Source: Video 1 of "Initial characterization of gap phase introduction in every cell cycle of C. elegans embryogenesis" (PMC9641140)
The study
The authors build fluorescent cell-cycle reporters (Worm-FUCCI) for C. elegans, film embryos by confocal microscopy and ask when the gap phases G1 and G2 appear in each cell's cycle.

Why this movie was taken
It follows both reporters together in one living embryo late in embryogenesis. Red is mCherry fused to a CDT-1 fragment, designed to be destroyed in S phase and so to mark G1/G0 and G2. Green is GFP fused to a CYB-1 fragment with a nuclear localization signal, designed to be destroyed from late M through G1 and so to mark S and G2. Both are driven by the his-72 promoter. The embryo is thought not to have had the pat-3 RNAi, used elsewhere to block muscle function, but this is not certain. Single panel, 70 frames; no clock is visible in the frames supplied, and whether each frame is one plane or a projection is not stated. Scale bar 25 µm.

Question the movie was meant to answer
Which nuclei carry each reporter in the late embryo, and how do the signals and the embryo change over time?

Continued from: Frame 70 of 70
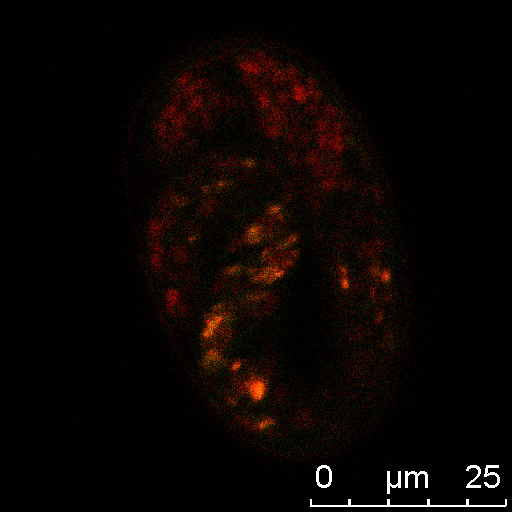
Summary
The embryo is a late, mostly differentiating *C. elegans* body in which cell-cycle state is read through protein destruction: CDT-1 fragment alone marks G1/G0, CYB-1 fragment alone S phase, and both G2. The movie has no clock, so only frame numbers order events. From frame 1 most labelled nuclei carry CDT-1 alone, including crowded small nuclei (probably neurons) and larger ones among gut granules (probably intestinal). By frame 2 the body is clearly folded. It then rolls inside a fixed shell, probably through muscle contraction with some focal changes (notably frames 23, 42 and 47–49), pausing briefly around frames 8–9 and 27–28. By about frame 64 roughly three lengths lie side by side, compatible with near-threefold elongation.

One CYB-1 nucleus is usually visible at first, about 3.5–4 µm across; a second appears in frames 5 and 12. Around frames 36–42 CYB-1 spreads over areas two to three times larger, then regathers in two nuclei about 3 µm across by frames 45–46. These travel as neighbours through about frame 64 without visible division. CYB-1 fades in them while a weak CDT-1 signal appears from about frame 52. They cannot be identified confidently from frame 68. Nuclear CDT-1 elsewhere falls by roughly 40% over the first 15 frames, then holds, while gut granules brighten in both channels.

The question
The movie answers partly. CDT-1 alone predominates, so most labelled cells read as G1/G0 (frames 1, 6, 18), and CYB-1 is confined to very few nuclei, at most two seen clearly together (frames 12, 35, 45–58). The only candidates for the double G2 signal are these two nuclei late on (frames 54–63), where CDT-1 is weak; no division is seen. A small double-signal body at one shell pole (frames 7, 12, 35, 41, 55) stays in place while the worm turns, so it is probably a polar body remnant or debris.

Rolling, focus and bleaching limit what reporter levels can show, and most cells cannot be tracked. Tissue identities are inferred from size and position. The CYB-1 pair is probably Z2/Z3, without marker proof, and its fate after frame 64 is unknown. In the study's other movie, an embryo that moves far less likewise keeps two CYB-1 nuclei low in CDT-1 through its later part.

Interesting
1. The pair's CDT-1-channel signal is only about a third of its CYB-1 signal early, rising and falling with it as bleed-through would, but matches or exceeds it by frames 54–63. Other work places Z2/Z3 in G2 (PMC9536838), where both reporters should persist. CDT-1 might reaccumulate late, or its transgene might switch on late in germ cells. Moderate confidence in the shift; autofluorescence could contribute. Test: a germline marker such as PGL-1, DNA content, a PCNA reporter, and a strain lacking the CDT-1 reporter.

2. CYB-1 leaves its compact nuclear form around frames 36–42 and returns dimmer. Nuclear import may falter, or the envelope may open without completed division; it could accompany the known non-mitotic remodelling of these cells. The spread is fairly certain, its cause unknown. Test: nuclear envelope and membrane markers with a plain NLS-GFP. The later CYB-1 fading could be bleaching, dilution, falling synthesis or APC/C activity; test with low-dose z-stacks in paralysed embryos and a destruction-resistant reporter.

3. Gut granules show mainly CYB-1-channel signal early (frames 1, 6). Between about frames 20 and 30 the brightest roughly double in the CDT-1 channel, while CDT-1 nuclei do not brighten. Autofluorescence may build up as they mature, or these lysosome-related granules may collect degradation-resistant mCherry. High confidence in the shift, low in the cause. Test: reporter-free embryos, spectral imaging and *glo-1* mutants.

